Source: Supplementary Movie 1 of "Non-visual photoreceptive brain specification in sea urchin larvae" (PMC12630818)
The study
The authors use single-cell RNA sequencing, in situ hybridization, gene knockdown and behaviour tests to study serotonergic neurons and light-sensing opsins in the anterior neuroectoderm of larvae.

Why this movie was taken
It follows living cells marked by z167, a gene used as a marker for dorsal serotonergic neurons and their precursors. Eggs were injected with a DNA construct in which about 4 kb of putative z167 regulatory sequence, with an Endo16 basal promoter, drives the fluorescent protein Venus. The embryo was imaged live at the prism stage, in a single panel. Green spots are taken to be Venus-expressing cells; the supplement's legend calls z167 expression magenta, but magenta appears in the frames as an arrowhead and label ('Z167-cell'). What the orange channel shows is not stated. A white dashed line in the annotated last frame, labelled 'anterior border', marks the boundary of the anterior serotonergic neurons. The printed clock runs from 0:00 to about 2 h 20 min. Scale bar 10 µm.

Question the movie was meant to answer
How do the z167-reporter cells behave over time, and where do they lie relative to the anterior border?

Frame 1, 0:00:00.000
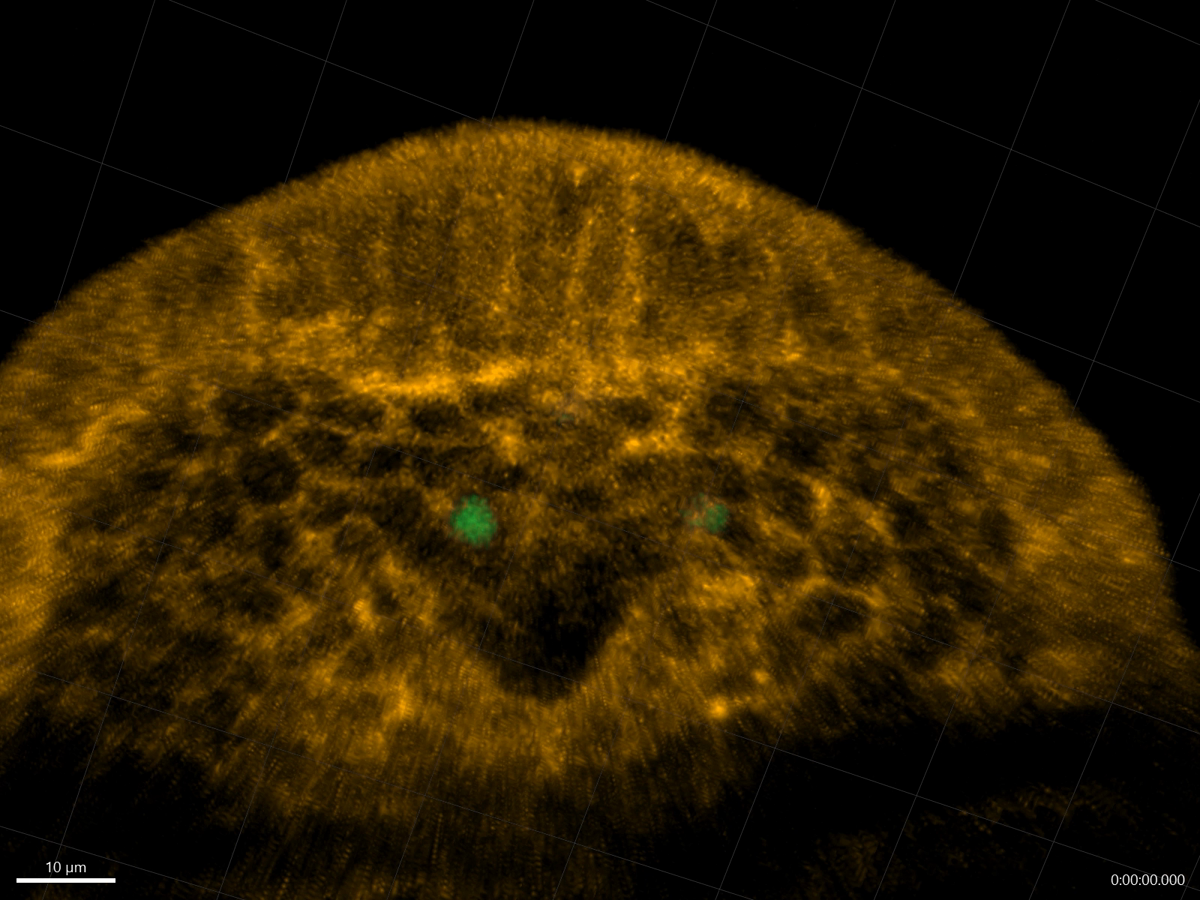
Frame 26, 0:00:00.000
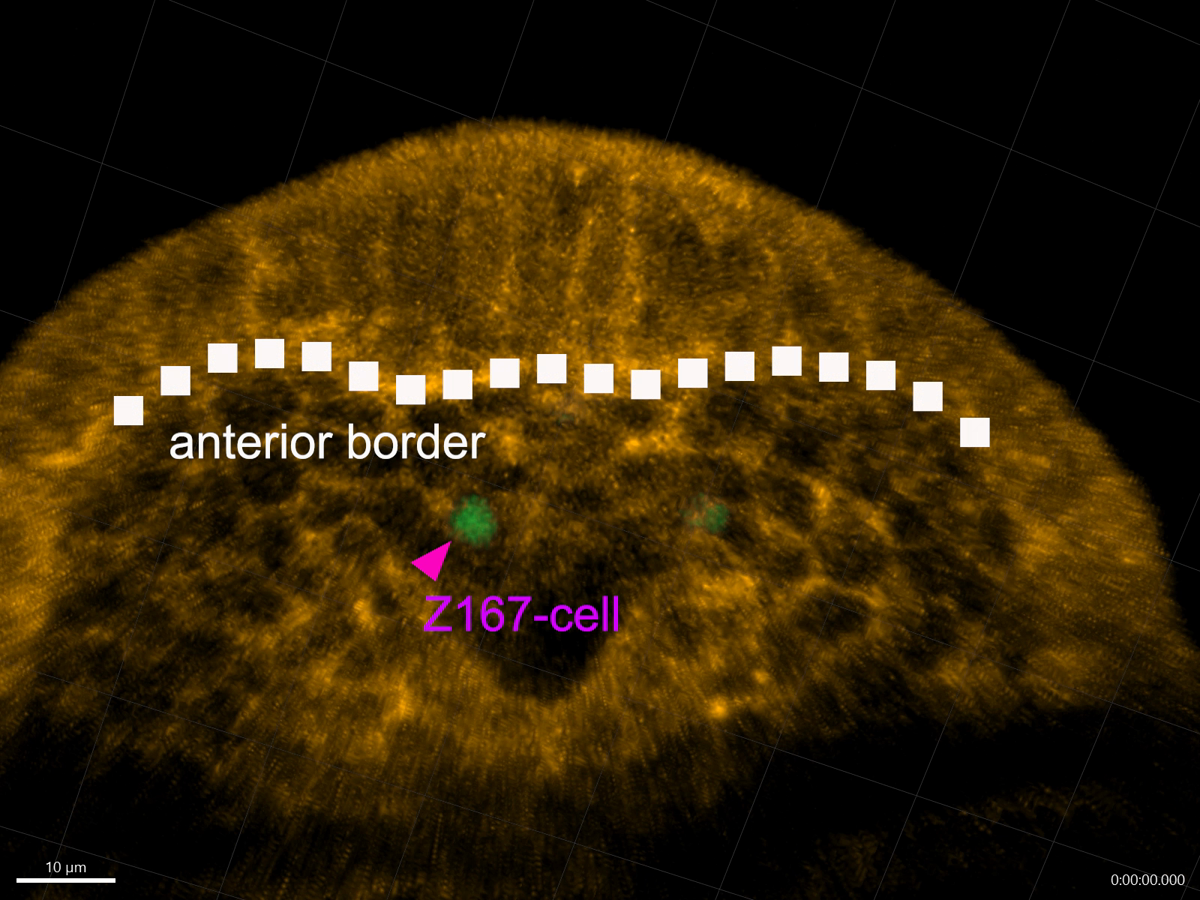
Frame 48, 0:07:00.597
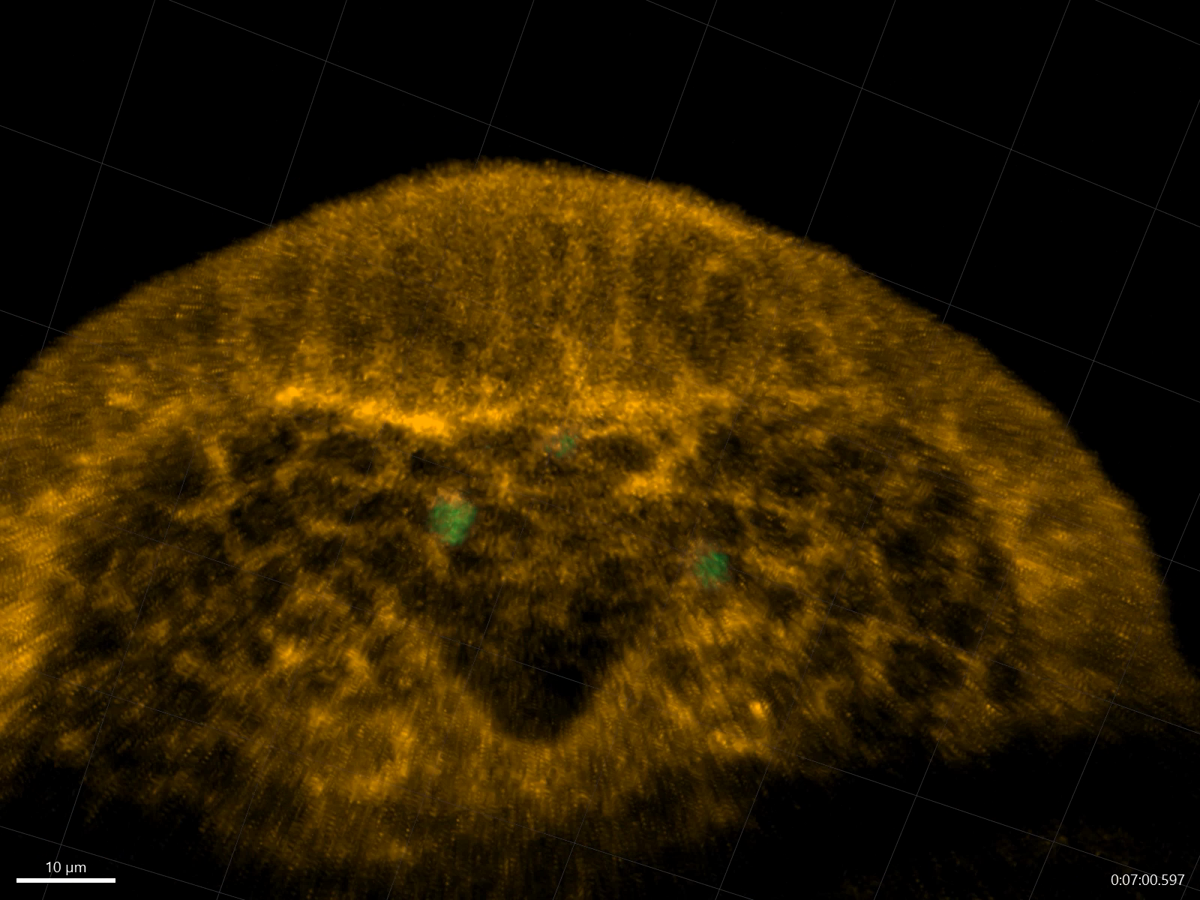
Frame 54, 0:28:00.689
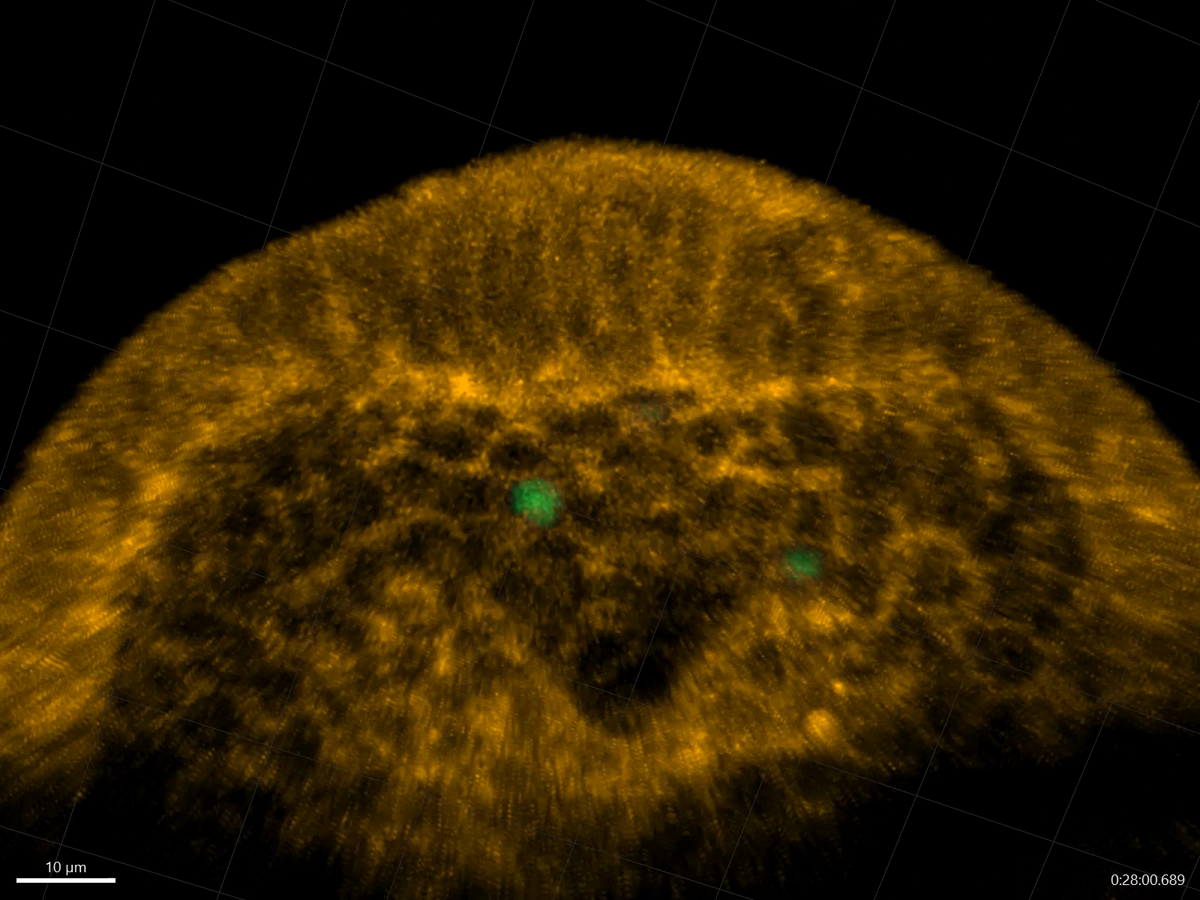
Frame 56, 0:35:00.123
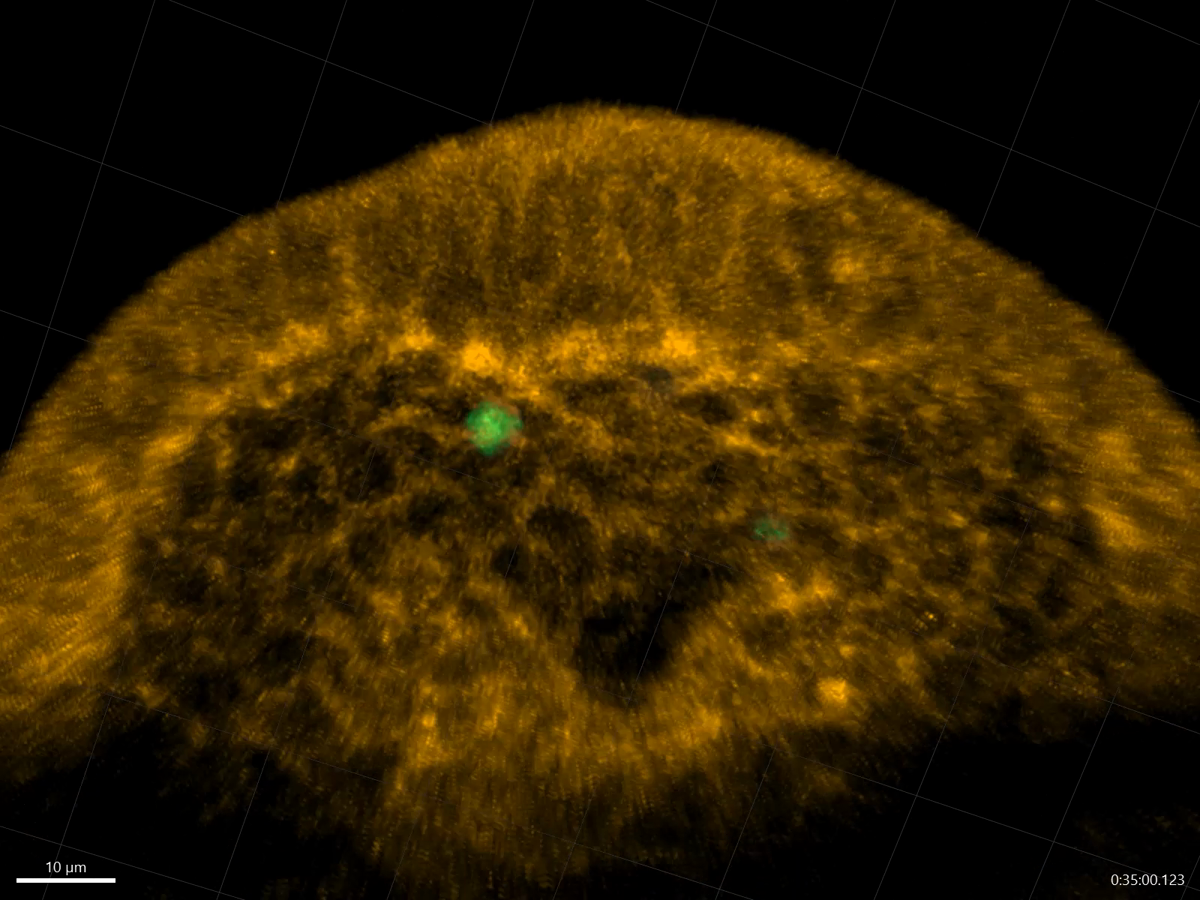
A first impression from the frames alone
The marked cell's net displacement is more lateral than anterior. Measured against the bottom of the hollow, the marked cell starts about 8 µm to one side. It is about 9 µm away at 0:28, about 20 µm at 1:13-1:34, 25 µm or more at 2:09, and the final labelled signal is about 22 µm away. Its secure approach to the border over the same period is only about 6 µm. The notes report outward slides singly but not this cumulative trend. Between 1:48 and 2:09 the fainter cell nearest the border keeps its distance from the hollow while the marked cell goes outward, so a shared turn does not explain all of it. Inference: z167 cells may disperse along the dorsal edge, spacing themselves or following a lateral cue, instead of simply heading forward.

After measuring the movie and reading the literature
Marked neuron precursor wanders sideways, not straight forward
In this one movie one labelled sea urchin cell ends up slightly further sideways than forwards, but it gets there by moving back and forth, and the only other labelled cell that could be followed throughout went forward without a sideways shift.

What could not be tested comes first. This is one embryo, one movie, two cells followed throughout; depth cannot be recovered from the rendered view, and no marker proves what the cells are. The sideways bias is found in one of the two.

The movie is meant to show a z167-reporter cell, taken as a dorsal serotonergic precursor, moving to the anterior serotonergic neurons. The first reader noticed that it ends further sideways than forwards and suggested dispersal along the dorsal edge.

The displacement is real in projection. Against the hollow the marked cell goes from 9.3 to 23.4 µm. Against tracked tissue it moves 14.8 µm laterally and 11.3 µm anteriorly; once in-plane turning and stretch are removed, 13.9 and 12.8 µm. So the excess is slight, although it holds for 25 of 25 choices of end points; for the right cell it holds for none. Its approach to the border, 14.6 to 3.3 µm, is larger than the reader's 6 µm.

Tissue motion does not explain it. Patches agree to about 0.2 µm per step while the cell departs by up to 8 µm in 3.5 minutes. A slow turn shifts the hollow about 5 µm against the dome, but the cell's 8.5 µm return at 0:38-0:49 occurs with that offset steady. Out-of-plane parallax could still contribute.

What fails is the trend. For 49 minutes the movement is almost purely forward. The cell then goes 14.2 µm outward and 5-7 µm back, comes in and forward, goes out again, and in the last step moves 7 µm inward and 4 µm forward, dimmer, beneath the border. It travels about 90 µm for a net of 19 µm. A random walk is not excluded, but that test also misses the other cell's obvious forward shift, so it decides nothing.

The right cell goes about 10 µm forward with at most about 1 µm lateral net, and another green cell ends about 8 µm from it, against even spacing. Fixed larvae show the dorsal neurons in a compact row.

The paper reports anterior approach and delaminated cells. Wandering on the inner face of the ectoderm is my inference; an ectopic mesoderm cell is possible, since 2.2% of embryos had them. A reviewer accepted movement, not migration. Ingression of ectodermal GAD cells in this species is known.

Verdict: one cell wanders sideways about as far as forwards; directed dispersal is not supported.

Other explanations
(1) Shared turn or parallax. FOR: the hollow drifts about 5 µm against the dome midline (+5.3 -> about 0); the tissue turns about 3 degrees in-plane, and correcting for this brings lateral and anterior almost level. AGAINST: 13.9 µm lateral survives the correction; the 8.5 µm return at 0:38-0:49 happens with the hollow-dome offset at 4.3-5.1 µm; the right cell's steps correlate weakly in x (0.20) and oppositely in y (-0.39). Out-of-plane parallax remains untested. About 0.15 as main cause.
(2) Directed lateral dispersal or spacing (the reader's). FOR: marked-right separation grows 24 -> 38 µm (44 at 2:16); lateral exceeds anterior in 25 of 25 end choices. AGAINST: this count is 0 of 25 for the right cell; another green cell ends about 8 µm from the right cell, so spacing is uneven; fixed larvae show a compact row at 48-72 h (Fig. 1k-n; scales not matched). No cue was tested. About 0.1.
(3) Ectopic Venus-positive mesoderm cell. FOR: reporter cells in mesoderm in 2.2% of 402 embryos; a round, fast-stepping cell resembles mesenchyme. AGAINST: anterior ectoderm 17.2%; several green cells near the border. No co-stain. About 0.15.

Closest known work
Nearest: PMC12630818 (source, opened): the same cell, reported as anterior approach. What is left as new: a lateral displacement of similar size and a non-monotonic path, in one cell.
PMC3892164 (opened at passages): same species, GAD-expressing ectodermal cells ingress and by prism some lie on the basal face of the ectoderm. Same: ectodermal neural-type cells leaving the epithelium. Differs: fixed material, no z167, no tracks.
PMC7555569 (opened at passages): GAD blastocoelar cells egress and form a strand along the ciliary band; different cells and stage.
PMC4996649 (opened at passages; abstract): immunocytes migrate and distribute in dorsal ectoderm and ciliary band, with Eph/Ephrin; mesodermal, not neurons.
PMC4621380 (opened at passages): motile small micromeres home to coelomic pouches; different cells.
PMC4839626 (opened at passages): serotonergic fate at the dorsal/lateral edge; patterning, not movement.
PMC6371548 and PMC9521734 (opened at passages): no tracking of these neurons in the passages returned.

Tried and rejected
References tried: dome midline, hollow centroid and tip, bright granule (its offset changes 4 µm in the first step, so check only), translation-registered tissue, affine-registered tissue. Affine correction weakened the headline to 13.9 against 12.8 µm and is reported. Border picks at 2:09 and 2:16 dropped. Common swing of the two cells: none strong. Sign-flip test: null, and fails its positive case. The other two green signals were not tracked as continuous cells because identity at about 1:20-1:31 is ambiguous. Not possible: depth, 3D registration, viewing Supplementary Fig. 6d, other embryos.

